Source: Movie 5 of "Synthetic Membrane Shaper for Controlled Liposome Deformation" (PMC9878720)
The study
The authors make cell-free synthetic liposomes by letting water-in-oil droplets sink through an oil/water interface into a hyperosmotic outer solution. They add DNA nanostars (cross-shaped DNA assemblies) and cholesterol-linked DNA oligos (chol-oligo) that attach to the membrane, and study liposome shape and protein binding.

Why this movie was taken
It shows a dumbbell-type liposome (lobes joined by necks) prepared with chol-oligo/nanostars; a companion movie shows one prepared the same way without them. For dumbbells, the DNA is added on the outside (typically 250 nM nanostars, 500 nM chol-oligo). Single panel, one confocal plane (spinning disk, 60× objective). The yellow signal is probably fluorescent membrane lipid (as in another movie of the set), but the caption does not state it. 1 image/s, 24 frames; no clock or scale bar, scale not given.

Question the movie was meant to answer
What outline do the lobes have when chol-oligo/nanostars are present, and how does it behave over time?

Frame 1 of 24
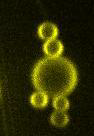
This is a cell-free liposome: a lipid bilayer enclosing aqueous solution, with no cytoskeleton or motor to shape it. The hyperosmotic outer solution draws water out, so the membrane has more area than a single sphere of its volume needs. Bending elasticity and any preferred curvature then decide how the excess is stored. Here the vesicle has partitioned it into one large lobe carrying five small ones: a two-lobe chain at one end, and a single lobe plus another two-lobe chain at the other. The signal, probably membrane lipid, outlines each lobe around a dark lumen.

Cholesterol anchors insert the chol-oligos into the outer leaflet, where they tether bulky nanostars. Loading one face probably favours bulging toward it and narrow necks, as externally bound proteins do on other vesicles even without crowding (PMC7021675), though this frame does not show the DNA itself.

The lobes are already formed and nearly round, and the small ones are similar in size, at roughly 40% of the large one's diameter. That ratio is approximate, because the large lobe's rim is about twice as broad as most small lobes' rims, so the plane probably cuts it off its equator. Theory for membranes with preferred curvature predicts spheres of up to two sizes joined by closed necks (PMC10784401). The necks are unresolved, so I cannot tell whether the lumens connect or some lobes merely adhere. The coming seconds test whether these outlines stay round or fluctuate.

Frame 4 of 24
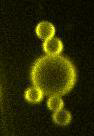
The liposome is rearranging by moving at its junctions, while each lobe keeps its size and nearly round outline. The lone small lobe travels roughly 10° around the large lobe, mostly in the first second, and the neighbouring chain's attachment shifts the same way. That chain's end lobe then swings about 30° the other way, mostly in the last second. The chain at the opposite end tilts only slightly, so this is not simply the whole liposome turning.

A fluid bilayer resists bending but not in-plane shear, so a narrow neck can probably pivot and slide across the membrane at little cost, driven by Brownian motion or weak flow. The steady outlines suggest that each lobe has little slack membrane at this resolution, with the excess area held in the lobe number. Sliding adhesive contacts could look the same, and one confocal plane hides out-of-plane rotation. Whether nanostars stabilise these outlines needs the DNA-free comparison.

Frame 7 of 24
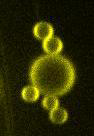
The liposome keeps flexing at its junctions, while its lobe count and nearly round outlines hold. The inner lobe of the two-lobe chain beside the lone lobe creeps about 8° around the large lobe, fastest in the last second. The lone lobe stays put, then shifts about 4° the same way. Both chains' end lobes tilt about 8° the opposite way around their inner partners, so both chains become more bent, the one beside the lone lobe by about 16° and the opposite one by about 10°. Rigid turning of the whole liposome cannot give opposite senses, although a few degrees of shared rotation or drift may contribute.

In the last second, the lone lobe's rim also overlaps the large lobe's less. It stays in contact, so this probably reflects pivoting or tilt through the focal plane rather than release. The movement looks like small thermal or flow-driven steps. No lobe buds or merges, which suggests the junctions are mobile while the division of membrane among lobes is stable over these seconds.

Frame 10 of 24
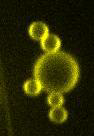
The liposome bends again at its junctions, with every lobe keeping its nearly round outline. The lone lobe slides about 12° around the large lobe away from its neighbouring chain over two seconds, then slips back a few degrees. The opposite chain's attachment moves about 12° toward it. This convergence rules out simple in-plane rotation of the whole body and supports independently mobile attachments, although tilt could still contribute.

The chain beside the lone lobe largely straightens: its end lobe swings about 25° over two seconds, mostly in the first, then stops with the chain still bent by about 15°. The opposite chain first turns back about 4°, then its end lobe swings about 12° the other way in the next second and 3° more in the last. Unequal timing and these reversals fit Brownian jostling better than one uniform flow, though local flow remains possible.

The lone lobe's rim overlaps the large lobe's again, strengthening the earlier reading of tilt or pivoting rather than release. No lobe merges or visibly changes size.

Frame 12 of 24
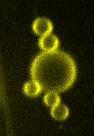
The liposome now bends mainly at the necks, or contacts, within its chains, while the chains' bases hardly slide. The two-lobe chain opposite the lone lobe straightens as its end lobe swings about 23°, faster in the first second. The chain beside the lone lobe, only slightly bent before, bends as its end lobe turns about 24° away from the lone lobe, faster in the next second. These rotations have opposite senses, so whole-body turning cannot explain them.

Both end lobes move the same way in space while the large lobe shifts the other way, toward the lone lobe. That could be chance bending of the whole assembly or a nonuniform local flow. The lone lobe barely moves itself, yet ends up about 9° nearer its neighbouring chain around the large lobe, undoing much of its earlier slide.

Lobe outlines stay nearly round through these swings, so the junctions yield with no visible deformation of the lobes. This remains consistent with soft, freely pivoting necks, and no lobes merge or detach.

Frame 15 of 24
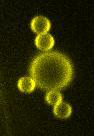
The liposome keeps flexing at its junctions, while the section through it shifts first toward and then away from the large lobe's equator. In the first second, the large lobe's rim becomes its sharpest, its outline widens by about 5% and its interior darkens, as the lone lobe and the neighbouring chain's inner lobe blur. The outline then narrows by about 12%, mostly in the last second, and its rim broadens and interior brightens while those small lobes sharpen. Trading sharpness between lobes fits tilt, vertical movement or refocusing; swelling followed by water loss would not do it. The large lobe's wider gap from the lone lobe and opposite chain is therefore not release: centre-to-centre distances hardly change.

In-plane motion again reverses. The opposite chain's end lobe swings about 18° over two seconds, carrying the chain through straight, then returns about 9°. The chain beside the lone lobe bends further, to about 60°, then springs back as its base slides roughly 10° away from the lone lobe, which moves about 8° the other way. These reversals and opposing slides favour Brownian jostling of mobile junctions over steady flow. The small lobes stay nearly round, with no merging.

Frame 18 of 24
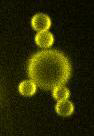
The chain beside the lone lobe now makes its largest slide so far, with its base travelling about 20° around the large lobe, away from the lone lobe, over two seconds and then stopping. Its end lobe moves much less in space, so the chain swings from bent one way, through straight, to bent the other way, then partly recovers. Probably the nearly spherical lobes act as hinged beads, with fluid membrane letting the base slide beneath its partner.

The lone lobe follows in the same sense by about 10°, so some rotation or flow may be shared, but the opposite chain's base barely shifts. That chain bends roughly 10° early and straightens in the last second. Rigid turning therefore cannot explain the whole pattern.

The large lobe stays blurred without shrinking further, consistent with a persistent off-equator section rather than continuing water loss. Small-lobe outlines remain nearly round despite the large slide, with no resolved merging or detachment.

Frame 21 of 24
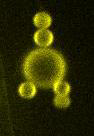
The chain beside the lone lobe tips out of the focal plane at its inner junction. Over three seconds its end lobe goes from a ring to a blurred, filled disc, while its centre moves about 15% closer to its partner's. This fits a section grazing the lobe's cap, with the chain foreshortened; shrinkage or fusion is less likely because the pair stays distinct. The opposite chain's end lobe also fills in the last second, suggesting a smaller tilt.

Meanwhile the large lobe moves sideways by about 12% of its diameter, while the lone lobe nearly holds its place. The neighbouring chain's inner lobe climbs along the large lobe by about a third of its own diameter, mostly in the last second, and the chain bends to about 40°. The lone lobe and this chain therefore shift one way around the large lobe, by about 12–14°, and the opposite chain about 7° the other, as mobile junctions allow. That opposite chain swings past straight, then turns back, as in Brownian jostling.

The large lobe stays nearly circular where its edge can be followed clear of its neighbours. Its flanks look straighter beside the lone lobe and chain, which overlap in an off-equator section could mimic, so real deformation at the contacts is not shown.

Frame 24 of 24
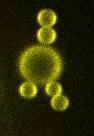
The neighbouring chain tips back toward the focal plane. Its end lobe moves back out from its partner, step by step over the three seconds and by at least 12%, but regains a clear ring only in the last second. That supports the earlier reading of tilt rather than shrinkage or fusion. The opposite chain's end lobe fills further for a second, then also regains a clearer rim.

The lone lobe slides roughly 13° toward this chain over two seconds and stops. The chain's base then moves about 10° toward it in the last second, while the chain, unbending throughout, becomes almost straight. The opposite chain's end lobe swings out first; its base then follows by about 8° in the last second and leaves the chain bent the other way. These staggered, converging slides again suit loosely hinged, fluid junctions jostled thermally, perhaps with weak flow.

The large lobe remains blurred and its flanks still run rather straight toward the lobes beside them, as overlap in this section would give. All six lobes stay distinct and nearly round: with chol-oligo/nanostars present, the joints move while the lobe outlines hold. This movie alone cannot attribute that stability to the DNA.

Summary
This liposome is a fluid bilayer without motors or a cytoskeleton. Osmotic water loss left it with excess membrane area, stored as one large lobe and five small ones. Chol-oligo/nanostars on the outer face probably favour outward lobes and narrow necks, but the DNA is not visible. All six lobes are present at 0 s and remain at 23 s.

What changes is their arrangement. Small lobes slide around the large one, typically 3–5° per second, and chains hinge by about 10–35° within seconds, often reversing. The largest slide, about 30° at the base of the chain beside the lone lobe, runs from 13 to 16 s. The plane cuts the large lobe off its equator from the start, comes closest to the equator at 12 s, and sits further off from 14 s onward; tilt, vertical movement or refocusing could cause this. An end lobe tips out of focus at 18–20 s and regains its ring by 23 s. Steps at the three attachments are only weakly correlated, which suggests Brownian motion at soft junctions, while the large lobe's net drift, about 0.4 of its diameter, suggests added weak flow. No budding, fusion or detachment is visible.

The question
The lobes have smooth, nearly circular outlines, and these persist for 23 s while the junctions pivot and slide. Frames 1, 7 and 12 show this best, frame 13 shows the large lobe's sharpest outline, and frames 18 and 24 show the small lobes still round after the largest rearrangement. Straighter flanks of the large lobe beside its neighbours late on may be an overlap effect.

The movie answers the descriptive question clearly for the small lobes and partly for the large one, whose rim is mostly out of focus. Fine undulations below the resolution cannot be excluded. In another movie of this study, probably the DNA-free companion, the dumbbell has two pear-shaped lobes that taper into a wider neck. That contrast fits a role for the DNA in closing necks and rounding lobes, but one liposome of each kind, with unknown and perhaps different excess area, does not establish it.

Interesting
First, attachment sites move over the large lobe. This could mean necks diffuse in fluid membrane, or that separate vesicles roll while adhering. In another dumbbell movie of this study, a bleached lobe regains membrane signal, from under a tenth to about nine tenths of its partner's, as the partner dims slightly and the pair pivots by over 30°. A lipid-continuous junction can therefore pivot. I am confident of the movement here, but continuity of these particular junctions is untested; photobleaching one small lobe's lipid and an encapsulated dye would test membrane and lumen.

Second, the five small lobes have similar diameters, roughly 36–46% of the large lobe's in section. A shared preferred curvature could set this size, since theory allows at most two sphere sizes on a uniform membrane (PMC10784401). Consistent differences of up to about 20% among them, and cuts away from the equator, make that tentative. Measuring lobes in z-stacks across nanostar doses and osmolarities would test it.

Third, the lone lobe and the neighbouring chain's base stay about 46–78° apart around the large lobe, although contact would need only about 30°. DNA-coated lobes may repel sterically or electrostatically, or membrane bending around necks may do so. Chance is equally plausible over 23 s, so confidence is low. Longer tracking of many pairs, with varied salt and without DNA, would distinguish these.

